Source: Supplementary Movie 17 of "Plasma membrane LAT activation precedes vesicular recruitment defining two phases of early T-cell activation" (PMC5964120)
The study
The authors image human Jurkat T cells activated through the T-cell receptor, to examine how signalling microclusters at the cell surface and intracellular vesicles relate to each other in space and time.

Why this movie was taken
It is a close-up of one region of a whole-cell movie (Supplementary Movie 16), made to look at a single vesicle at high resolution. The living cell was dropped on a coverslip coated with stimulatory antibody and imaged by TIRF-SIM, which shows only the layer next to the coverslip, 5 min after initial stimulation. Green is ZAP-70 (Apple-tagged), a kinase used to mark microclusters, the sites of receptor signalling. Red is VAMP7, a vesicle SNARE protein (Emerald tag in the figure legend, Halo tag in the movie legend). The grey sphere marks the tracked vesicle; the line is its software-drawn track, coloured by time from blue (earliest) to red (latest). Single panel; the printed clock runs from 0 to 1 min 28 s, about 1 s per frame. Scale bar 0.5 µm.

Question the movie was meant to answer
How does a VAMP7 vesicle move over time, and where is it relative to ZAP-70 microclusters?

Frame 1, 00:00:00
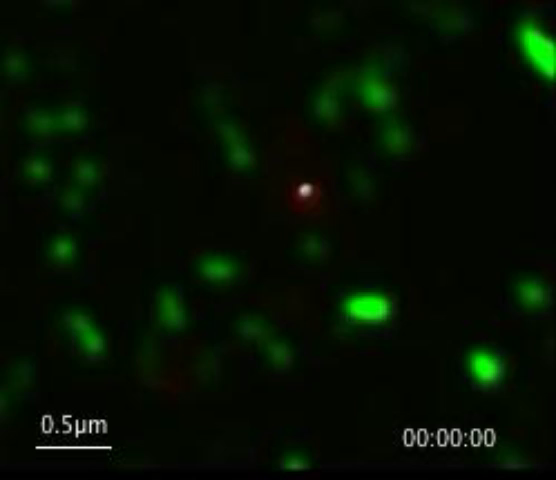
A Jurkat T cell is signalling through its receptors where its membrane presses on stimulatory antibody. Known biology: engaged receptors are phosphorylated by Lck, ZAP-70 docks on their phosphorylated ITAMs, and it then phosphorylates the adaptor LAT, which recruits further effectors. Some LAT also resides on intracellular vesicles, and VAMP7, a SNARE that drives membrane fusion, has been implicated in bringing that pool to the surface. Whether such vesicles feed microclusters, or are recruited to them after signalling begins, is the wider issue; this movie asks where one VAMP7 vesicle travels relative to ZAP-70.

About five minutes after initial stimulation, ZAP-70 is already gathered into many separate microclusters, so receptor signalling is established here. Their uneven brightness suggests that they hold different amounts of kinase, and the elongated ones may be neighbours lying close together. The tracked vesicle carries weak VAMP7 signal and sits in a gap between clusters, roughly 0.35 µm from the nearest faint ones and farther from the bright ones. That dimness could mean few VAMP7 molecules or a vesicle held slightly above the membrane, where TIRF excitation fades. It has not engaged a microcluster yet, and a single frame cannot show whether it is tethered, diffusing or being carried along the cytoskeleton.

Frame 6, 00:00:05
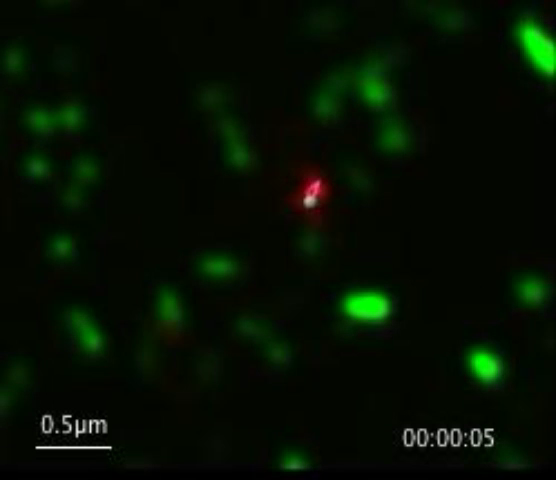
The vesicle is jittering within its gap between microclusters, and it has probably come closer to the plasma membrane. Its VAMP7 signal stays weak for the first 2 s, then brightens about threefold at 3 s while ZAP-70 changes little. A vesicle dropping deeper into the evanescent field would do this, so the earlier dimness more likely reflected height than a shortage of VAMP7. The signal remains compact, with no spreading flash to suggest fusion.

The VAMP7 centre first shifts about 0.1 µm away from the faint cluster nearest it, then returns by about 0.05 µm, ending roughly 0.35 µm from that cluster. The track marker jumps from one side of the spot to the other and so exaggerates the reversal. Such small movement fits loose tethering or confined diffusion, perhaps in the cortical actin mesh, better than a sustained motor run, though two steps cannot settle it. The stillness between steps is not evidence of pausing, because each image is shown two or three times and new ones come only about every 2.3 s.

The ZAP-70 microclusters hold their positions, so the vesicle moves against an essentially fixed signalling array and has not yet joined any of them.

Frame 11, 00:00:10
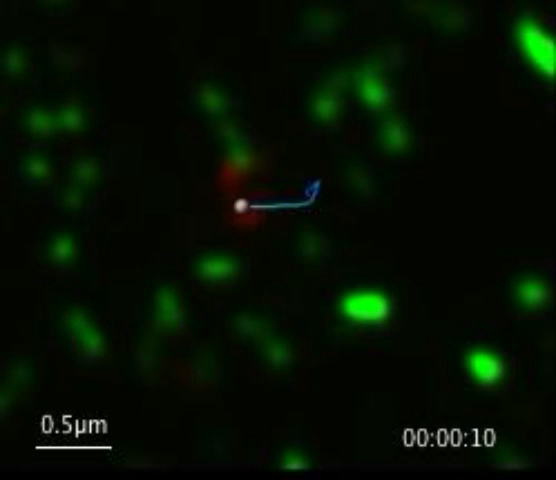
The vesicle has probably broken out of its confinement and is travelling toward an elongated ZAP-70 microcluster. The track shifts about 0.1 µm by 7 s, then about 0.35 µm in the same direction in the next new image, at 10 s. That persistence weakens my earlier preference for confined diffusion alone: a short motor-driven run is plausible, although release from a tether followed by free diffusion could also do this.

VAMP7 is bright and compact at 7 s, then becomes two dim patches about 0.25 µm apart, with the tracked position between them. One patch touches the near end of the microcluster. The peak falls by half but the total VAMP7 by only about 15%, so blur from movement during acquisition, or a second vesicle, explains this better than lifting away. Nothing clearly shows fusion.

The microclusters remain in place, so the approach comes from VAMP7 moving. The elongated microcluster itself is changing, however: ZAP-70 at its far end rises about 1.6-fold between 7 and 10 s, while the near end, where VAMP7 touches, stays level. More kinase may be binding receptors there, or that part of the membrane may have settled onto the coverslip. The gain lies about half a micrometre from the VAMP7, so the vesicle is not its obvious cause.

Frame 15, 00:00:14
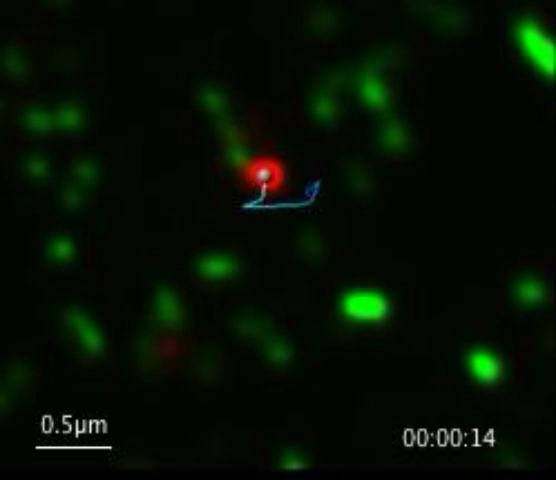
The vesicle has reversed course and dropped back toward the plasma membrane beside the elongated ZAP-70 microcluster. It backtracks about 0.15 µm by 12 s, then moves another 0.15 µm toward the cluster by 14 s, ending about 0.2 µm from the cluster's near end, where the two signals meet. That turn argues against one continuous motor run; tethered diffusion or switching between cytoskeletal tracks fits better.

VAMP7 stays dim and diffuse through 13 s, then becomes one bright, compact spot, its apparent hollow centre being only the tracking sphere. Recovery of the signal favours a vesicle that had lifted or blurred rather than fused, though a second vesicle is not excluded, since faint VAMP7 lingers along the cluster. The brightening shows no spreading that would mark fusion.

ZAP-70 in the cluster does not rise, so proximity has had no visible effect on it yet. A separate, faint VAMP7 spot, probably another vesicle, now sits beside a different microcluster.

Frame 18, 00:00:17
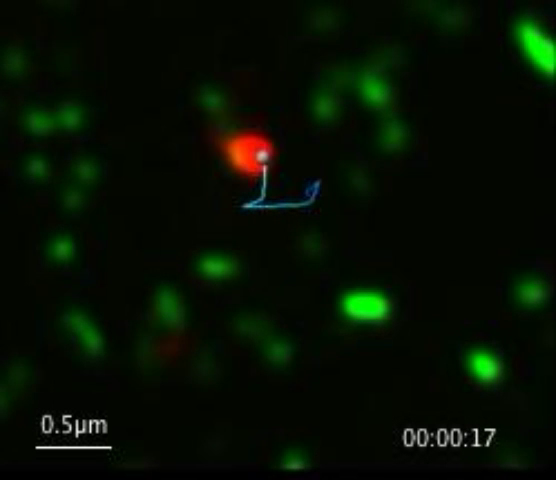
The vesicle has now moved onto the near end of the elongated ZAP-70 microcluster, its first clear overlap with a signalling site. By 17 s its VAMP7 signal has shifted about 0.2 µm toward the cluster, and the two signals mix along the cluster-facing side. The track marker sits about 0.1 µm behind the VAMP7 centre, so the track understates this contact. Returning to the same cluster after backing away suggests local capture or a track ending there, though chance re-encounter remains possible.

VAMP7 also becomes broader and, in total, about 60% brighter, with a short tail along the cluster. Closer approach to the membrane, motion during acquisition or overlap with the suspected second vesicle could each explain this. Fusion could too, but it would require VAMP7 to spread into the membrane and fade, which is not visible here. Lateral overlap does not prove docking, since the vesicle may still lie slightly above the cluster. The array stays fixed, so the vesicle came to the microcluster.

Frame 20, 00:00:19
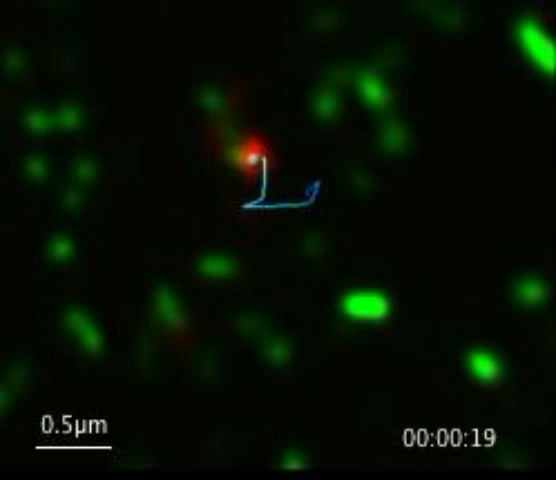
The vesicle stays at the near end of the elongated ZAP-70 microcluster but probably lifts slightly from the plasma membrane. By 19 s its VAMP7 signal is smaller and less than half as bright in total, while its centre stays within about 0.05 µm. The track moves about 0.07 µm toward the cluster, mostly catching up with a vesicle already there, so this is lingering rather than a new approach. Remaining in place after arrival modestly favours local capture over a passing encounter, though this rests on two successive images about 2 s apart.

Fading beside faint VAMP7 patches along the cluster raises the possibility of fusion, but a compact core persists and the patches are separate rather than a spreading halo, so complete fusion is unlikely. Departure of an overlapping second vesicle could also explain the loss and would account for the broad signal at 17 s.

ZAP-70 at the contact shows no clear gain: its overlap with VAMP7 is simply easier to see now that VAMP7 is dimmer.

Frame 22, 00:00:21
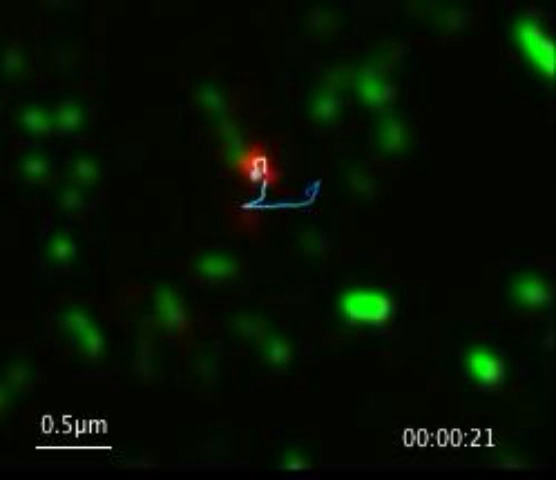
The vesicle is slipping back from the elongated ZAP-70 microcluster without letting go of it. By 21 s it has shifted about 0.1 µm back toward where it came from, so the VAMP7 signal now borders the cluster's near end with only a narrow overlap. A short reversal that keeps contact fits a loose tether, or local trapping by cortical actin, better than firm docking. Free diffusion over such a small step is still possible.

VAMP7 remains bright and compact, so the vesicle has survived the encounter and complete fusion at 17-19 s is now less likely. The faint VAMP7 patches along the cluster have largely gone, and another has appeared about 0.4 µm away, near the vesicle's earlier turning point. These are probably other vesicles passing in and out of the evanescent field, though noise could contribute.

The cluster's ZAP-70 strand looks slightly more continuous, but reduced VAMP7 overlap or flicker could explain that, so it is not evidence of kinase recruitment.

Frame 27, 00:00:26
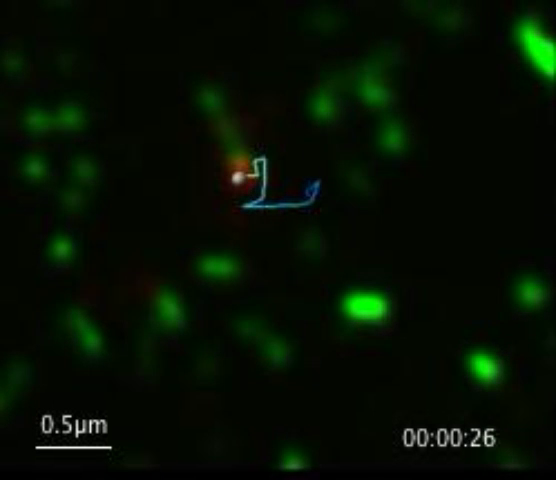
The vesicle swings around the near end of the elongated ZAP-70 microcluster instead of leaving, so its slip at 21 s was not the start of a departure. By 24 s it has moved a little under 0.1 µm sideways, and it then shifts only slightly, with VAMP7 mixing with ZAP-70 at the cluster's tip. About 9 s of contact, shifting around one end, strengthens the case for a loose tether or local trapping over a chance encounter.

VAMP7 drops by about half with that step and is slightly weaker still at 26 s. The vesicle has probably lifted within the evanescent field, as it seemed to do earlier; so abrupt a drop does not suggest bleaching. Fusion is possible, since faint VAMP7 lies nearby, but no spreading flash was caught, and a brief one could fall between images. Renewed brightening of a compact spot would favour lifting.

ZAP-70 in the cluster shows no sustained rise. VAMP7 near another microcluster now appears on its opposite side, though this may be a different vesicle.

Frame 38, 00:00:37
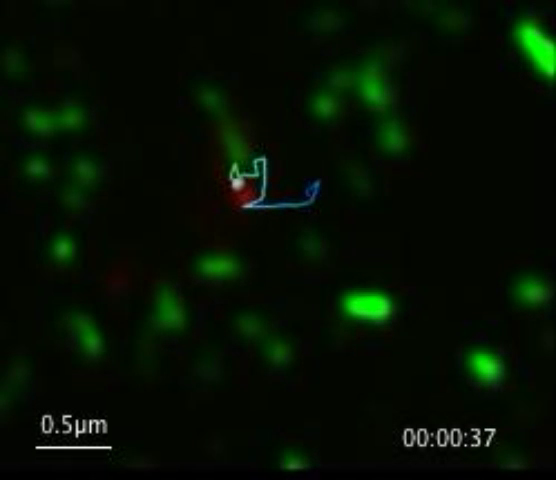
The vesicle survives its long contact and then begins to back away from the elongated ZAP-70 microcluster. By 28 s its VAMP7 signal has partly returned as a compact spot against the cluster's tip, about half again as bright as at 26 s, which supports lifting rather than complete fusion as the cause of the dimming at 24-26 s.

By 32 s VAMP7 has dimmed again and its centre drifts off the tip, ending by 35-37 s about 0.15-0.2 µm farther back with little or no overlap. The track marker lags on the cluster side, so it understates this retreat. After roughly 15 s at one end, such a slow, short withdrawal fits a loosened tether or a slightly wider actin cage better than a motor run. Dimming without a spreading halo probably means the vesicle rose slightly, though bleaching may contribute.

The cluster keeps its place and shows no clear, lasting ZAP-70 gain, so any transfer of cargo remains unseen. Another faint VAMP7 spot now lies apart from the microcluster it bordered earlier, so that association, if it is the same vesicle, was also transient.

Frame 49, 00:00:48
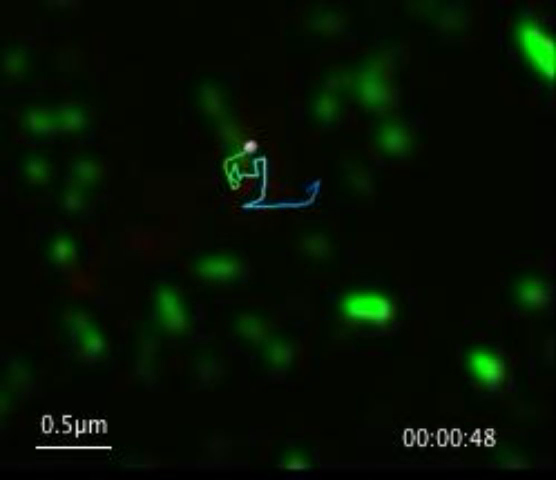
The vesicle has probably risen out of the evanescent field near the elongated ZAP-70 microcluster, although fusion is harder to exclude than before. VAMP7 fades and becomes diffuse between 37 and 41 s, leaves only weak traces on either side of the cluster's near end by 44-46 s, and is barely detectable at 48 s. VAMP7 spreading into the membrane could also produce this, but no preceding flash is visible. Another VAMP7 spot moves up beside a round microcluster and brightens by 44-46 s, so general bleaching is not enough to explain the loss.

The track reaches one flank of the cluster by 41-42 s, then crosses its tip by about 0.2 µm by 44 s. From 40 s, however, the stronger VAMP7 remnant stays about 0.25 µm behind the marker, just off the near end, so these steps probably follow a different, fainter signal and are weak evidence that the vesicle moved.

The microcluster stays in place. ZAP-70 at its far end is somewhat weaker, so the encounter still shows no sign of kinase recruitment.

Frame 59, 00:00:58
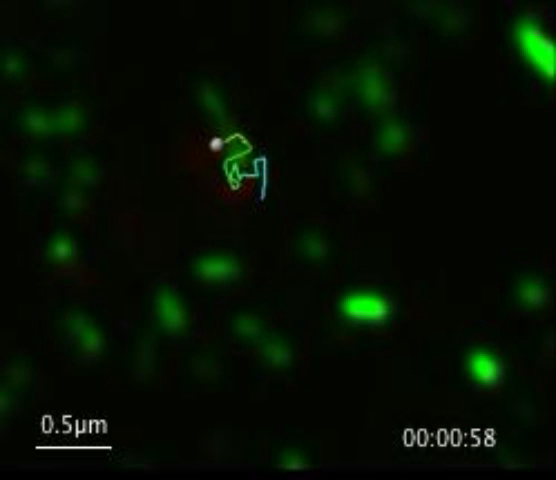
The tracked vesicle probably stays around the near half of the elongated ZAP-70 microcluster, crossing slowly from one flank to the other. The tracked position creeps about 0.1 µm by 56 s, then steps another 0.15 µm or so by 58 s. This back-and-forth around one site continues to fit a loose tether or local trapping rather than directed transport.

Weak VAMP7 returns over the cluster by 55 s, which makes permanent loss through fusion at 41-48 s less likely, if this is the same vesicle. That identity is insecure: by 58 s there are two diffuse VAMP7 patches about 0.35 µm apart, one just beyond the track marker and one near the vesicle's earlier contact position. Two vesicles at the edge of the evanescent field could explain this, as could a switch in tracking; splitting is possible but not seen.

ZAP-70 along the middle of the microcluster rises briefly, to about one and a half times its previous level at 54-56 s, where and when the weak VAMP7 returns, and falls back by 58 s; other microclusters stay level overall. Transient kinase binding would look like this, but so would that patch of membrane pressing briefly closer to the coverslip, which would brighten both markers together. One short rise cannot tie it to the vesicle.

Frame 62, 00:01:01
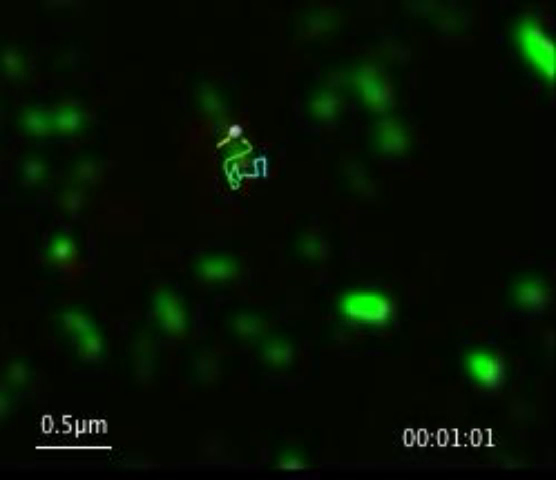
The vesicle probably reverses again and returns to the elongated ZAP-70 microcluster, while nearby VAMP7 rises towards the edge of the evanescent field. By 1:01 the tracked position steps about 0.15 µm back from the flank onto the cluster's axis, nearly undoing its last step. Another short return to the same site fits local trapping or a loose tether better than motor-driven departure.

Both diffuse VAMP7 patches fade together in that step, leaving only a weak trace over the cluster near its tip, and no clear spot at the track marker. The position therefore rests on very little signal, and a switch between vesicles remains possible. Fusion of two separate patches at once is unlikely, and no spreading flash appears. VAMP7 beside the round microcluster persists, so bleaching alone does not explain the loss.

ZAP-70 brightens slightly in several distant clusters but not clearly in this one, so I see no local kinase recruitment in this step.

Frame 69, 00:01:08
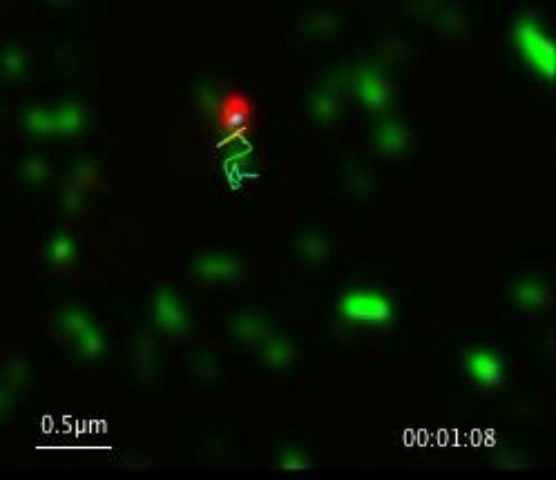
A VAMP7 vesicle drops back toward the plasma membrane beside the elongated ZAP-70 microcluster, probably the tracked one after some 20 s of weak signal. Only faint VAMP7 flanks the cluster at 1:03-1:04; a compact spot emerges by 1:06 and becomes much brighter at 1:08. This strengthens vertical movement over fusion as the cause of the fading at 41-48 s. A new vesicle arriving could look the same, because the track had so little signal to follow. Brightening can also precede fusion, but VAMP7 is not yet spreading.

The tracked position makes small sideways steps and ends only about 0.1 µm farther along the cluster, with the VAMP7 centre slightly ahead of it. The vesicle now borders the cluster's farther part, so my picture of trapping at the near end was too narrow: a loose tether or slow movement along its side fits better.

ZAP-70 there is no brighter, perhaps slightly dimmer, so renewed proximity brings no visible kinase gain.

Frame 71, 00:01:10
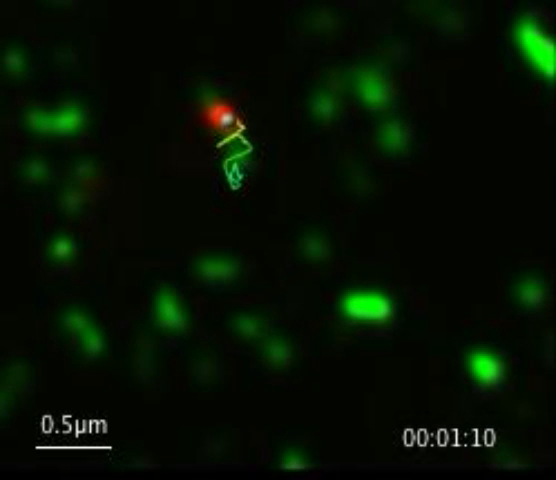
The vesicle edges back onto the farther part of the elongated ZAP-70 microcluster after bordering its side. By 1:10 the VAMP7 centre has shifted about 0.1 µm sideways, and its margin now overlaps the faint ZAP-70 there. The tracked position follows by only about 0.07 µm, so the track slightly understates this contact. Another short step that keeps the vesicle at the same cluster fits a loose tether or local confinement by cortical actin, although one step cannot exclude free diffusion or a brief motor-driven move.

VAMP7 loses about a third of its brightness but stays compact, so the brightening at 1:08 did not lead to visible fusion. A slight rise from the membrane or blur during acquisition could explain the loss.

ZAP-70 remains weak at the contact and the surrounding microclusters keep their places. The vesicle is again adjusting its position against a nearly fixed signalling site, without clear kinase recruitment.

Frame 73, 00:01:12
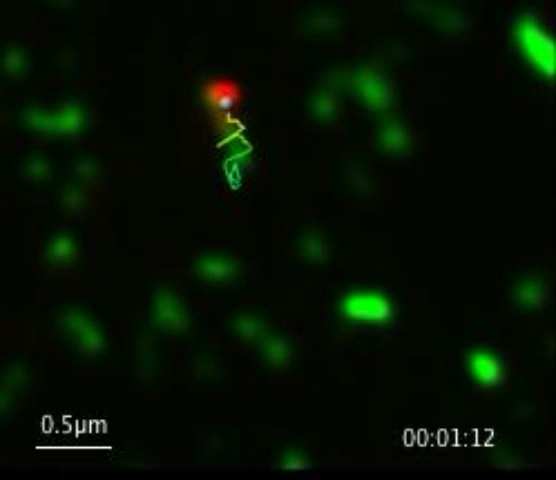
The vesicle is working its way along the elongated ZAP-70 microcluster and has reached its far end. By 1:12 the VAMP7 centre has advanced about 0.15 µm over the faint ZAP-70 there, and the two signals mix along one margin. The track follows by only about 0.1 µm, so it again lags. Net progress in one direction since 1:06 weakens the idea of a single fixed tether at the near end. Stepwise movement between attachment sites, or a short run on a cytoskeletal track beside the cluster, now fits better, although diffusion can produce a few aligned steps.

VAMP7 is slightly broader and as bright or brighter, so the vesicle has stayed close to the membrane. A weak VAMP7 trail remains over the stretch just left, probably from blur during acquisition or a second vesicle; membrane left behind by partial fusion is less likely, as the core has not faded. ZAP-70 along the path and at the far end reads about a fifth to a third higher than at 1:10. Bright VAMP7 lies over it and could account for much of that gain, so recruitment is not established.

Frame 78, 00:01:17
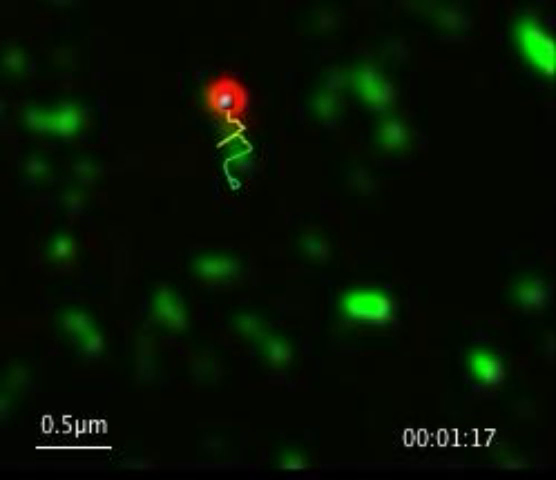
The vesicle has stalled at the far end of the elongated ZAP-70 microcluster and is probably settling closer to the plasma membrane. By 1:15 its VAMP7 signal extends slightly back over the track marker, and by 1:17 it is a rounder spot about 0.25 µm across and twice as bright in total as at 1:12, its centre within about 0.05 µm of where it was. Three successive images over 5 s without further advance weaken my suggestion of a run along a cytoskeletal track. Attachment at a new site, or confinement by cortical actin, fits better, though a motor-driven vesicle can also pause.

Brightening in place suggests descent into the evanescent field. Early fusion could look similar, but VAMP7 keeps a distinct edge and does not spread or fade. The weak trail behind has diminished, which favours blur or a passing second vesicle over membrane left by partial fusion. ZAP-70 remains faint at the vesicle's margin and does not rise as VAMP7 doubles, so this close and longer stay brings no visible kinase recruitment.

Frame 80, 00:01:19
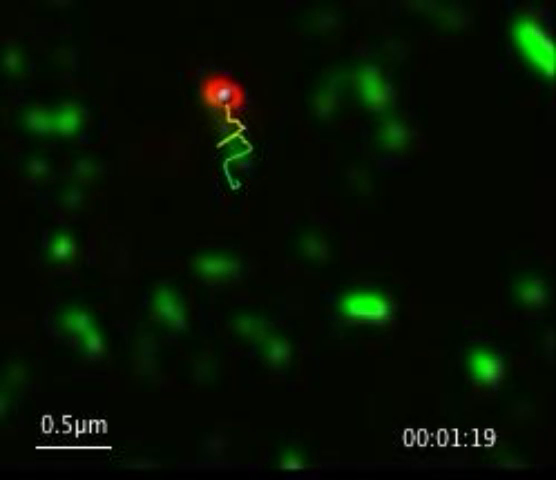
The vesicle remains held at the far end of the elongated ZAP-70 microcluster, with only a small adjustment in position. By 1:19 its VAMP7 centre has shifted about 0.05 µm outward and sideways, onto the faint ZAP-70 at its margin. Seven seconds within roughly 0.1 µm strengthens the case for local attachment or confinement by cortical actin over a continuing motor run, although a paused motor could look the same.

VAMP7 changes from a round spot to a slightly oval one, with the same peak and about a quarter less signal in total. Motion during acquisition or a slight change in the vesicle's shape or tilt probably explains this. Fusion is not supported, because VAMP7 neither spreads into a halo nor collapses.

ZAP-70 along the stretch just left is weak, perhaps a little weaker, and the faint ZAP-70 beside the vesicle is now partly masked by VAMP7. Prolonged proximity still brings no visible kinase recruitment.

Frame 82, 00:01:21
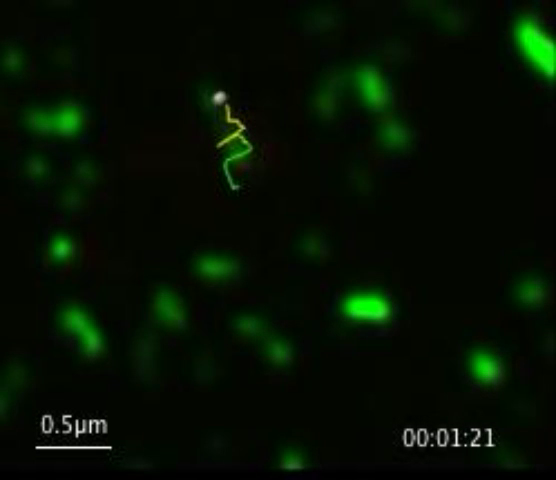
The vesicle abruptly leaves the evanescent field or fuses with the plasma membrane, after several seconds held bright at the far end of the elongated ZAP-70 microcluster. Between one image and the next, VAMP7 falls by more than 90%, and it is gone by 1:21. The track marker shifts by less than 0.1 µm and now rests on no visible VAMP7, so it says little about where the vesicle is.

So sudden a loss does not suggest gradual bleaching. A quick lift fits the earlier disappearances and returns. Fusion deserves more weight here than I gave it at 1:19, because the vesicle brightened and stalled near the membrane first. VAMP7 diffusing through the membrane could thin out between images about 2 s apart, so a missing halo does not exclude it. A compact spot reappearing here would favour lifting.

Faint ZAP-70 beside the marker is probably just unmasked by the loss of VAMP7. It shows no gain, so signalling does not visibly respond.

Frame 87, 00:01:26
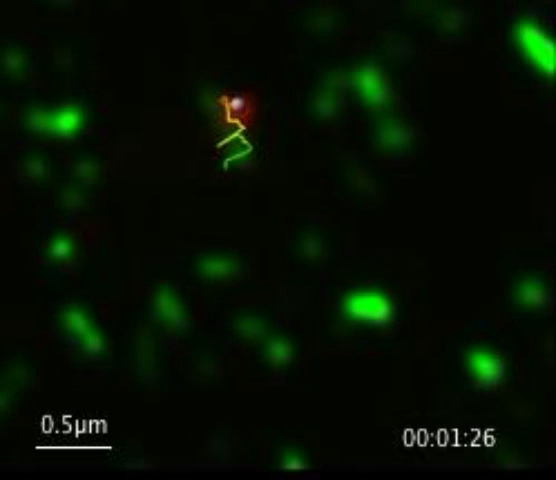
The vesicle probably drops back toward the plasma membrane at the far end of the elongated ZAP-70 microcluster, after about 5 s out of the evanescent field. VAMP7 is nearly absent, with only a faint, diffuse trace beside the marker by 1:24-1:25; then a spot about 0.2 µm wide reappears at 1:26, 0.1-0.15 µm from where the track had been waiting. I named such a return as favouring a lift, so complete fusion at 1:21 now looks less likely. A second vesicle arriving at the same site would look the same, because nothing visible links the two signals.

VAMP7 has less than half its brightness before the loss and is softer-edged, which fits incomplete descent or movement during acquisition. Partial loss of VAMP7 through a transient fusion is possible but not shown.

Reappearance so close to the same spot supports local retention, with the vesicle bobbing vertically. It comes back on the side away from the faint ZAP-70, which stays at or below its level at 1:21, so there is still no visible kinase recruitment.

